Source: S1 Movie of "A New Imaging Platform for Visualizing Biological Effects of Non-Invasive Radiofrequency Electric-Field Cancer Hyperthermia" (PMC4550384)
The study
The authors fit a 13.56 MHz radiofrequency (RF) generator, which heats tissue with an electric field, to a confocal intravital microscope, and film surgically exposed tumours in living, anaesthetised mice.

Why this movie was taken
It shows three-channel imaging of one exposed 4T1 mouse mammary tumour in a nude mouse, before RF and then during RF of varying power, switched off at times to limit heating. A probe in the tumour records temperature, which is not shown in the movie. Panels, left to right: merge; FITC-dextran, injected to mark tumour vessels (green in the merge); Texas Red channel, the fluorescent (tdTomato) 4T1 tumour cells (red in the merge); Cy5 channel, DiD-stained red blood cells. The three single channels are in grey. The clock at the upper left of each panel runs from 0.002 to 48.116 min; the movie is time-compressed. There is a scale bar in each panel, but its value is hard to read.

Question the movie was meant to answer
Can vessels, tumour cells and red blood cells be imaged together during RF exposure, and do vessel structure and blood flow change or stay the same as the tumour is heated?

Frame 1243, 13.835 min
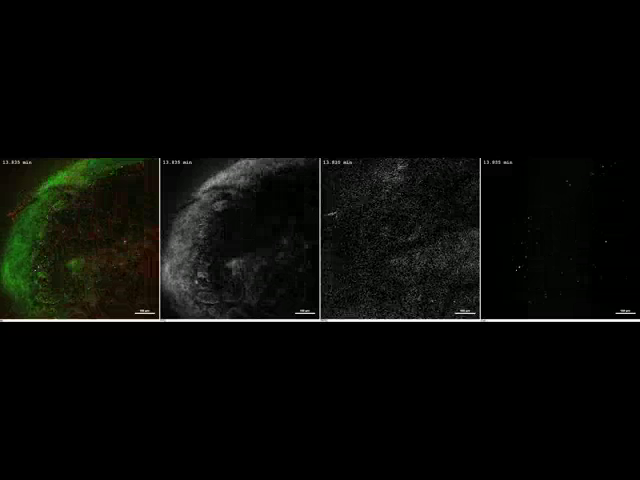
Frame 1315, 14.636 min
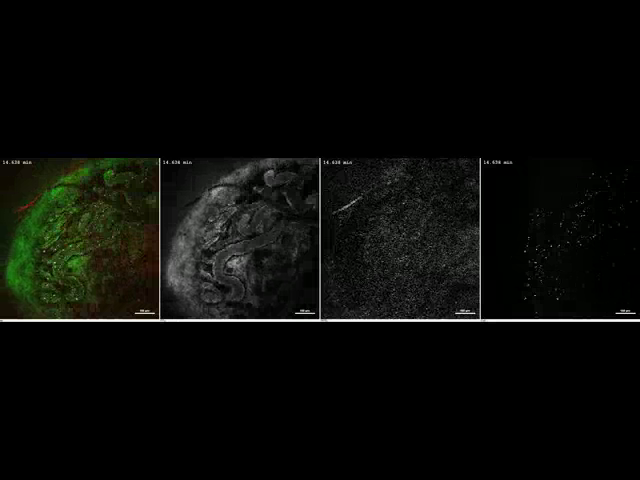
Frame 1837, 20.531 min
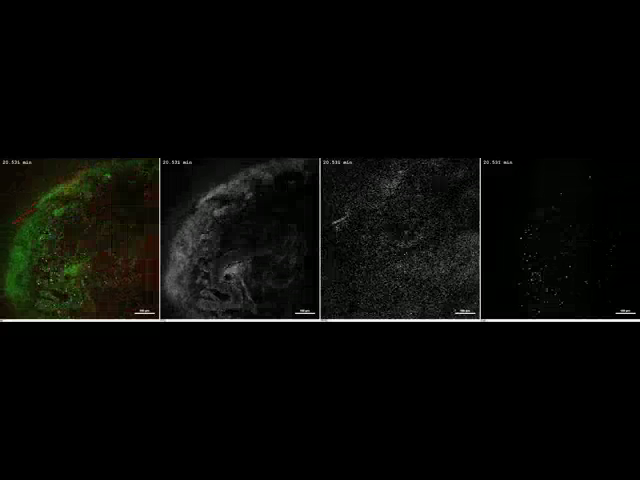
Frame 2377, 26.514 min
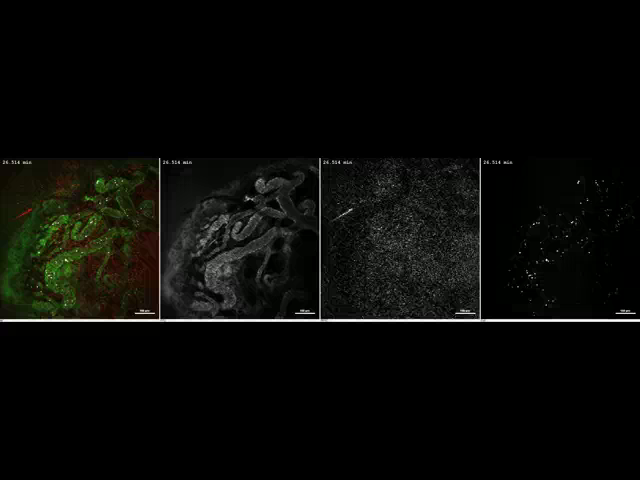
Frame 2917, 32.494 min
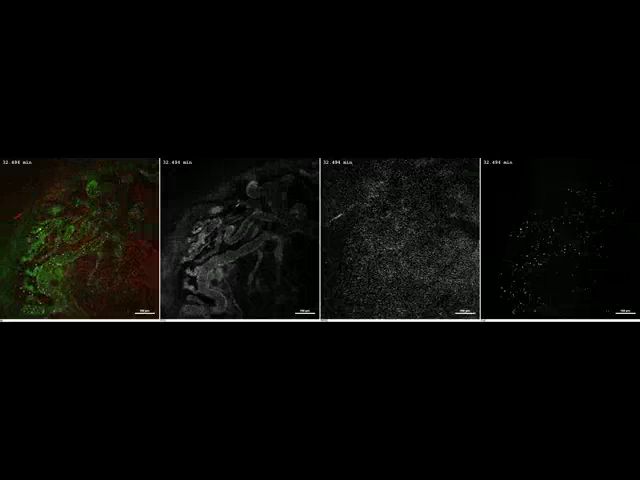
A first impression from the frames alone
Dextran contrast inverts: tissue fades while lumens keep their signal. Seen: early on, dim lumens run through dextran-rich tissue. After about 10.6 min the rim falls to about an eighth and the patch to about a quarter, while the main lumen changes little from 12 to 43 min. Inference: leaked tracer may be draining, or bleaching because it sits still while plasma is renewed. A further possibility is acidification: fluorescein dims at low pH, and heating can acidify tumours, while plasma is buffered. The fading could then report tissue chemistry instead of tracer loss. The opposite behaviour would be expected if heating strongly raised leakage.

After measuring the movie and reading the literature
Leaked dye fades while vessels stay bright
In one heated mouse tumour, green dye lying in the tissue around the vessels brightened for about 11 minutes and then faded several-fold over the next half hour while the main vessels dimmed much less; the cause, whether laser bleaching, drainage or tissue shifting, cannot be told from this movie.

No test in this material can settle the cause: there is no sham tumour, second tracer or matched unscanned field, and the one proxy test of bleaching came out mixed. What can be settled is the observation, in one tumour.

Early on, the large S-shaped vessel is a grey tube running through brighter dextran-laden tissue; by 38-42 min the vessels stand bright on dark ground. After aligning 334 of 411 later frames on the vessels, 5 of 5 tissue points fade between 12-16 and 38-42 min, by 2.4-fold in the patch and 2.7 to 7.7-fold along the rim, whereas 0 of 2 lumen points do (40 to 35; 23 to 31). The first reader's eighth is the extreme of four rim points. The lumen is not perfectly steady: signal at red-cell positions drops about 24% overall and 37% from its 11-min peak. Before fading, the rim about doubles in the first 11 min, though refocusing falls inside that rise.

Focus swings are large in this movie, but from 8 to 32 min they move the rim by about a tenth or less, and no late frame recovers the early rim. Slow deformation out of the plane remains possible, mostly late.

Bleaching of standing dye, with plasma renewed by flow, and drainage or wash-out are the simplest accounts, and I rate them equal. Rim loss does not follow temperature, which rose, eased and rose again. In one comparison more-scanned rim lost more (0.63 kept, against 0.48), as bleaching predicts; in the other, least- and most-scanned rim kept the same share (0.28 and 0.27), which speaks against it. The fully scanned patch also faded least, and the rim first brightened under the same laser. I withdraw the idea that the decay slows; vessels contaminate the measure behind it. Acidification is unlikely as main cause, because a four-fold loss would need about pH 5.8 (inference from a textbook pKa).

The fading is absent in the one usable repeat: in S2, tissue signal rises from 17 to 23 before the vessels collapse, although that record ends too early to test the later fall. S5 green stays level and S3 has almost no green. Fig 8D shows FITC rising in another tumour.

The source prints the fading in Fig 5 but discusses only narrowing and red-cell flow. I found no paper reporting it as a result. Its use is as a caution: falling tissue dextran under continuous scanning should not be read as lower leakage without a sham and an unscanned neighbour.

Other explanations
1) Tissue swelling or sinking so the tracer layer leaves the plane (about 23%, mostly late). For: field and plane drift, rim fades more than the patch, residual rim scatter grows after 32 min. Against: focus swings from 8 to 32 min hardly alter the rim and no late frame recovers it; registration corrects only sideways shift.
2) Acidification dimming fluorescein, as main cause (about 3%). Inference from textbook pKa about 6.4: 4-fold loss from pH 7.2 needs about pH 5.8, 8-fold about pH 5.5; heating usually shifts tumour pH by tenths. No pH measurement exists here, so a small contribution is untested.
3) Display rescaling or laser drift (about 2%): tissue and lumen would scale alike; they do not. Part of the 24-37% lumen fall could still be this, or plasma clearance. Texas Red fibre 85 to 63-70 is another laser and dye.
4) Heat-driven end of leakage, or failing perfusion, stopping resupply: about 2% alone, possible co-factor with clearance. The rise before 11 min fits warming-induced leakage, but it was not registered and includes operator refocusing at 6.2-7.0 min.

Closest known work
Nearest: PMC4550384 itself (opened), which prints the fading unremarked in Fig 5 and plots the opposite in Fig 8D. Left as new: only the quantified tissue-versus-lumen divergence in one tumour, without a cause.
PMC4368817 (opened, passages): 70 kDa dextran in mouse skin; after electroporation tissue fluorescence shows a small initial decrease, then a near-linear rise. Same readout, different trigger, opposite main trend.
PMC3315578 (opened, passages): dye-dextrans leak progressively into interstitium in the chick CAM; accumulation, not fading.
PMC10887035 (opened, passages): ultrasound-driven dextran extravasation with a moderate decrease within about a minute in one event; different cause and time scale.
PMC8534089 (opened, passages): hyperthermia raises permeability for hours, then baseline returns; no fading of leaked FITC-dextran in passages returned.
PMC4927593, PMC5347121 (opened, passages): same RF field, uptake studies; no such fading in passages returned.
Searches found no paper reporting this inversion, but match titles and abstracts only. That fluorescein bleaches and plasma is renewed is established knowledge, not a citation.

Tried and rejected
Focus swing as sole cause: rejected for 8-32 min, not for slow deformation. Global display or laser change: rejected by lumen points. A slowing decay (band fit tau 16, 26, 34 min): withdrawn, because vessels enter that band late; hand boxes and registered points do not consistently slow. Scan-dwell test of bleaching: run, mixed, not decisive. S2 left panel as sham: looped clip. First S2 measurement had the white graph in its crop; redone. Texas Red as a FITC bleaching control: different dye and laser. Data after 42 min: not used, motion.

